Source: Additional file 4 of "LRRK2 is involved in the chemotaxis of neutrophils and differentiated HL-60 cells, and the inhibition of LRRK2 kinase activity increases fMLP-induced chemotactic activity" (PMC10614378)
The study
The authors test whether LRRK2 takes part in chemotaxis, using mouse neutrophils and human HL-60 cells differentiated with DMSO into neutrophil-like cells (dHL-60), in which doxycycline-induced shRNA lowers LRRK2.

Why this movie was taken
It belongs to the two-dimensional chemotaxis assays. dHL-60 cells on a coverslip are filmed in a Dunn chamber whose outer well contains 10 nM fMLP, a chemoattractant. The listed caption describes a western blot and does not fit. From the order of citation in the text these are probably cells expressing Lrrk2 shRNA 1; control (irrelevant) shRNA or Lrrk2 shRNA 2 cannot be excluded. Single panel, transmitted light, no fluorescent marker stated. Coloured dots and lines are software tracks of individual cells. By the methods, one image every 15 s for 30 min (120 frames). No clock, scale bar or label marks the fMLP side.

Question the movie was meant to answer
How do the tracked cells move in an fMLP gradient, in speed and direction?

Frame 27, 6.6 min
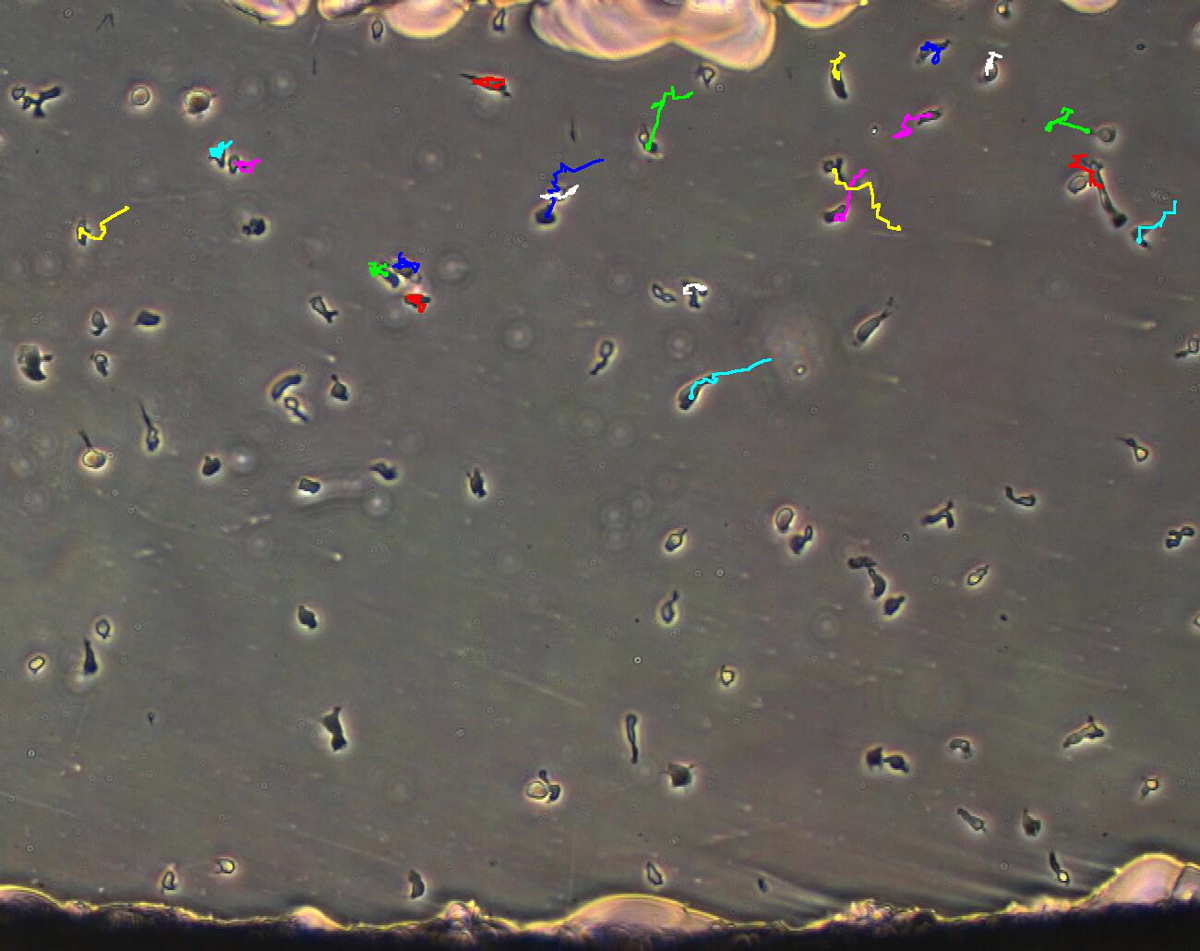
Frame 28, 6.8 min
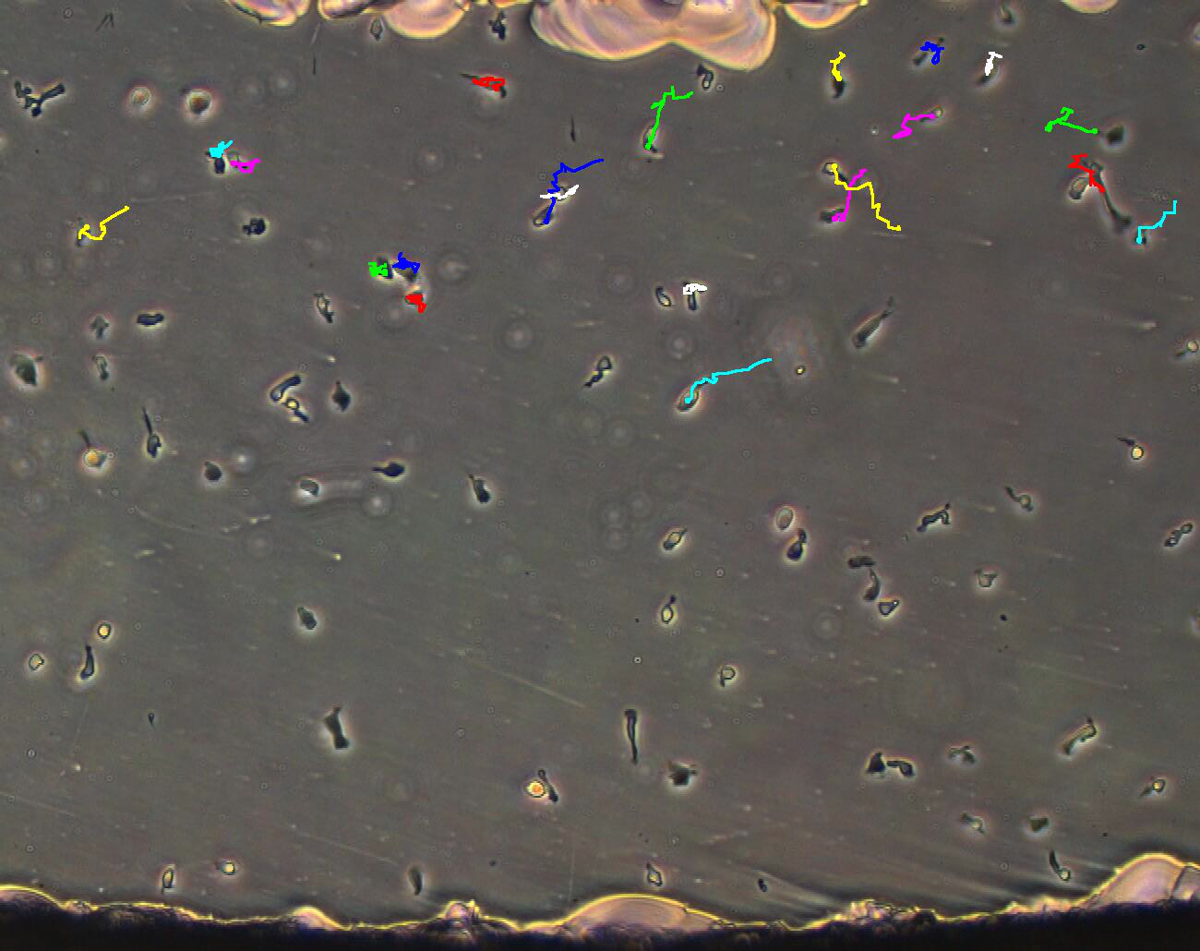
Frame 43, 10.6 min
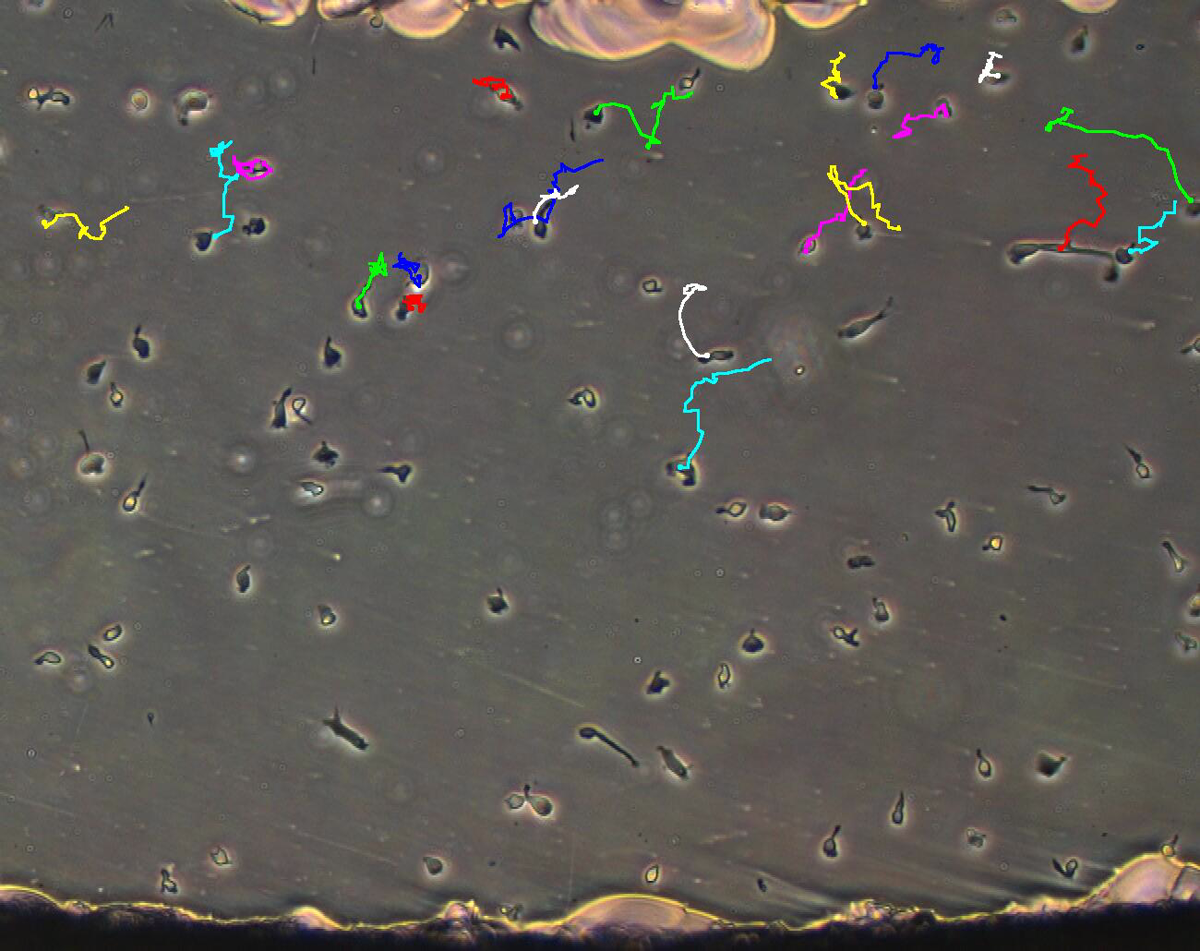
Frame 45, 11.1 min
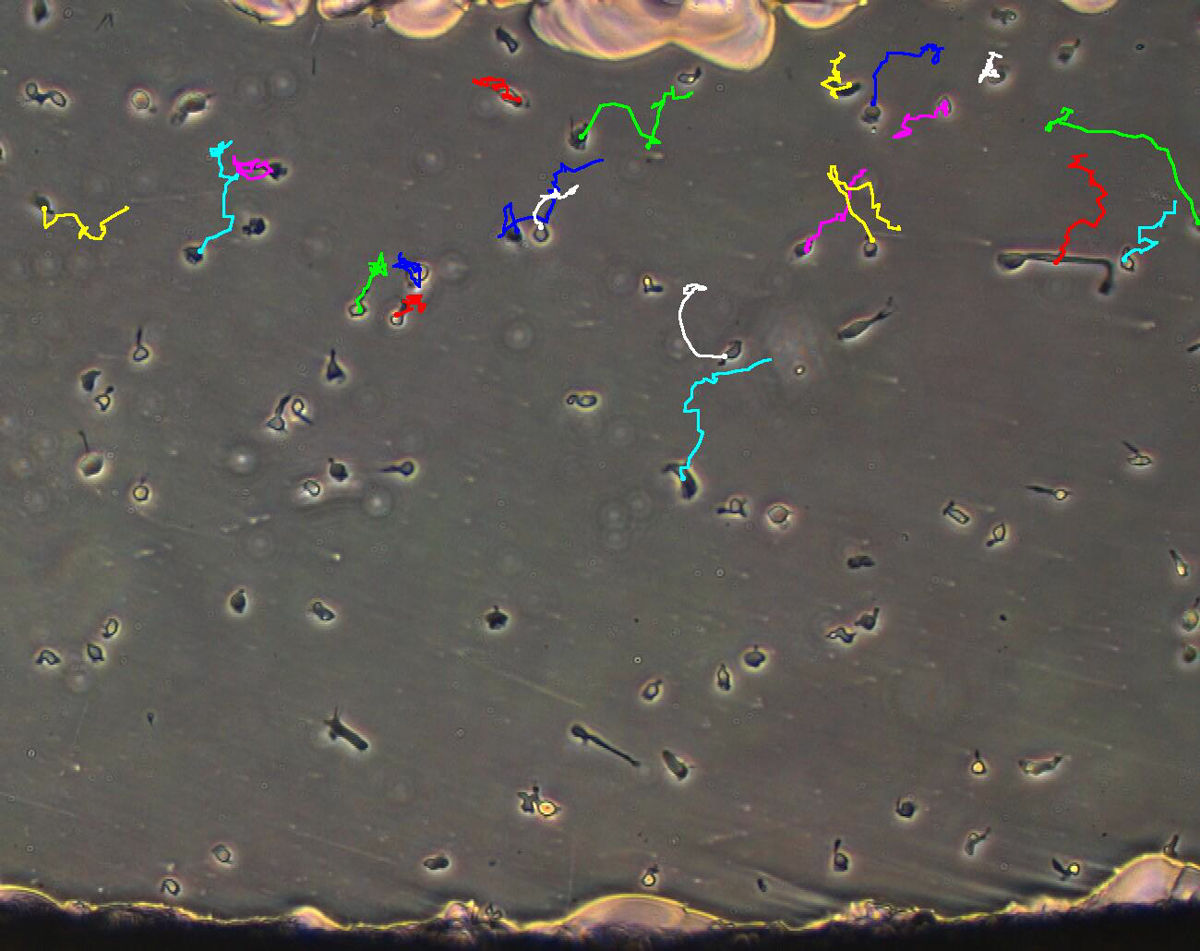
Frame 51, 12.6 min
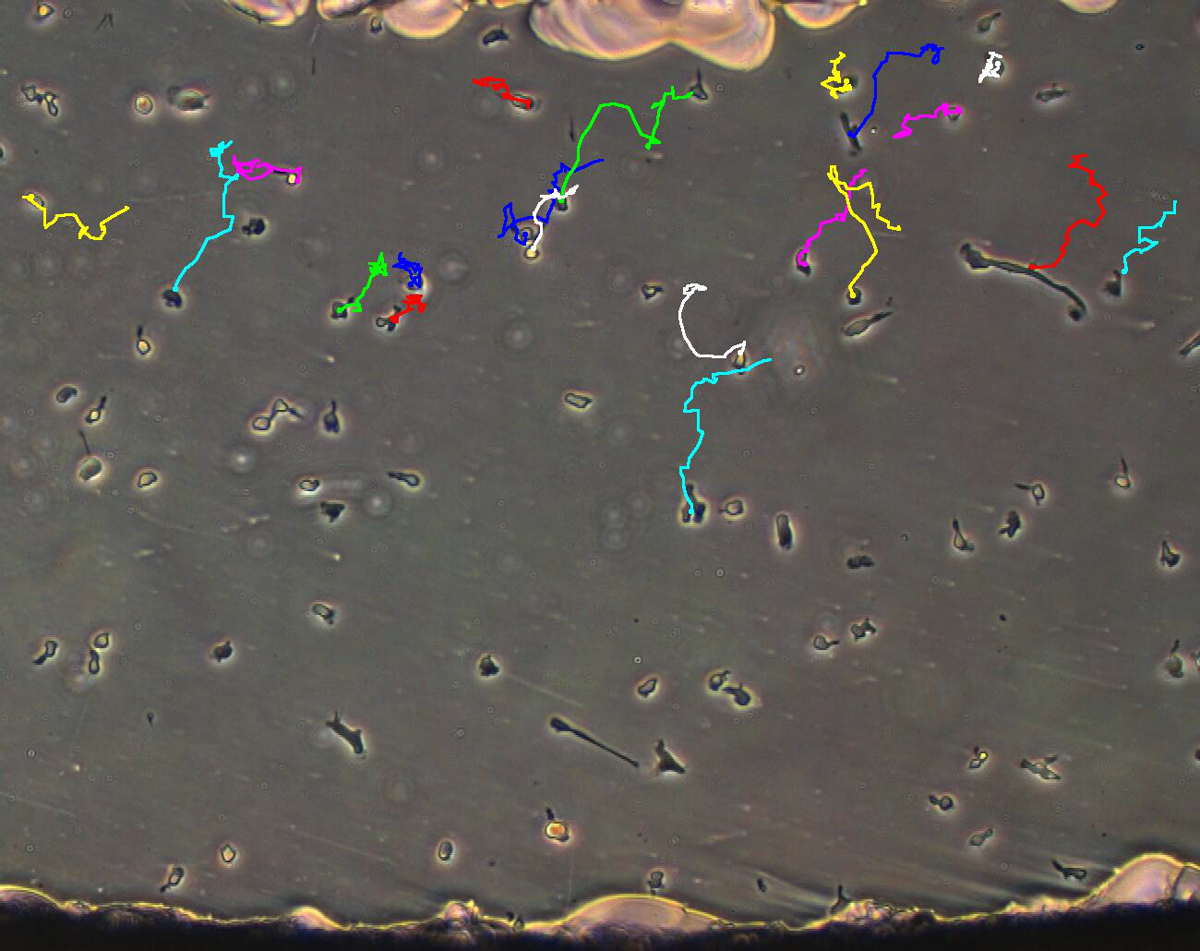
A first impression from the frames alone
A strand with an active lobe at each end lasts more than 20 min, becomes a necked dumbbell, then re-stretches without separating. Two branches from one apex align into a strand several ordinary cell lengths long by about 8.6 min. It bends, shortens to a dumbbell with a narrow neck (about 25-28 min), gathers, and stretches again with a spread lobe at each end by 29.7 min. Normal neutrophil-like cells resolve rival fronts quickly. A stable two-ended state could mean failed long-range inhibition between fronts, an unusually large or multinucleate cell attempting to split by traction (cytofission, known in other crawling cells), or two cells joined by a tether or unfinished cytokinesis. The repeated near-splitting and re-stretching is not explained by the background.

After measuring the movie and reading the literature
Large crawling cell keeps two opposed fronts
One neutrophil-like body stayed stretched between two crawling ends for more than 20 minutes, shortened to a dumbbell and stretched again without splitting; a second such body was followed in the probable control film, so the behaviour does not appear to need loss of the kinase, and whether each is one large cell or two joined cells is untested.

What cannot be tested comes first: there is no membrane, nuclear or actin label, so whether the object is one cell or two joined cells stays open, and my attempt to relate strand lifetime to cell size returned no output.

The described object is real. A bright rounded body with a dark forked foot (frames 1-5) gathers into one compact body at frames 15-17, and two lobes crawl out of it. By frame 36 they lie in one line; the strand grows to about 150-160 px at frames 55-75, against a median cell length of 23 px. Both ends keep a changing lobe, and a third side lobe comes and goes at frames 72-90. The strand shortens after frame 86, is a necked dumbbell at frames 101-113, gathers, and stretches again to about 110 px by frame 120. It is never seen to part.

The suggested meaning holds only in part. The first reader held that normal cells of this kind settle rival fronts quickly. But a comparable long-lived, re-stretching strand was followed in 1 of 5 other movies opened, and it is the probable irrelevant-shRNA control: a large bright body spreads into several lobes, becomes a strand by about frame 20, and shortens and re-lengthens twice, though other cells touch it on the way. Objects longer than 60 px were detected in 5 of 5 dHL-60 movies and 0 of 2 mouse neutrophil movies. These detections were not each checked by eye, scratches may inflate the control, and the mouse films differ in species, dose and duration. The behaviour therefore does not appear to need loss of LRRK2; one movie per condition allows no more.

The likeliest reading, at about 60%, is one oversized cell in tug-of-war with itself. Its area is about four times the median, but only 1.2-1.7 times that of two other stretched cells in the field. Another large cell opens into two bodies joined by a Y, while three other followed strands resolve, one of them with lobes at both ends. That hints that size matters and does not show it. Two joined cells, or daughters on a bridge, remain possible. Failed long-range inhibition is untested.

The passages and Figures 2 and 5 of the paper give speed and directionality only; its supplementary figures were not available. The nearest paper opened shows HL-60 cells stretched between two fronts at channel forks, where one front retracts. What is left as new is persistence beyond 20 min on a flat surface in two bodies. Interest is low. A nuclear stain, with cells sorted by size, would decide it.

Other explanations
(1) Two cells adhering or fused before the movie or at frames 1-5, about 20%: for, two abutting bodies at frame 1; against, another cell shows a bright body with a dark foot (though it too becomes two-lobed), and the index passes through one compact body at frames 15-17, which two adherent cells could also do. (2) Unfinished cytokinesis, two daughters on a bridge, about 10%: for, necked dumbbell at 101-113; against, side lobes, a thick strand and a single-body stage; no midbody label. (3) Ordinary-sized cell with a stuck end, about 9%: for, 3 followed strands stretch and resolve, and one of them (file 6) has lobes at both ends without obvious large size; against, larger area and >20 min persistence. (4) Chance overlap, drift or tracking artefact, about 1%: it moves and bends as one. (5) Separate question, LRRK2 knockdown as cause: not supported; the probable control has a comparable strand and more long detections (3.0 versus 0.85 per frame), with higher density (79 versus 47 objects per frame). Its coverslip scratches and edge shadows may inflate that count. One movie per condition.

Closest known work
Nearest paper opened: PMC10150694 (passages): HL-60 cells at channel forks form competing fronts, stretch, and one front retracts without tearing; nocodazole did not cause fragmentation. Same: a cell of this line stretched between two fronts. Left as new: on a flat surface, 2 followed bodies stay unresolved for over 20 min. PMC7804120 (passages opened): DMSO-differentiated HL-60 are larger and longer than primary neutrophils in narrow channels (about 38 to 78 um); no two-ended strand in the passages. Abstracts only, not opened: PMC3808352 and PMC9630475 (uropod retraction defects); PMC4900667 (membrane tension limits second fronts); PMC2645504 (model of crawling and cytofission); PMC11795228 (multiple pseudopods after RhoA or Cdc42 depletion).

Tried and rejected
Automatic length and area of the index object over time: failed because the track overlay splits the mask. Final run for linked strand lifetimes and rounded-body sizes returned nothing, so counts are detections per sampled frame, not cells, and the test of size dependence was not obtained; no call remained to repeat it. Two earlier scripts stopped on errors (a check after main and file 3). Detections were not overlaid for a visual check in the other movies. Confinement to the cell line is not established: the mouse films differ in species, fMLP dose (10 uM), gelatin and duration, and file 2 is out of focus around frame 40. Knockdown-specific reading rejected. Search for giant or binucleate HL-60 with two fronts gave no relevant paper; titles and abstracts only.

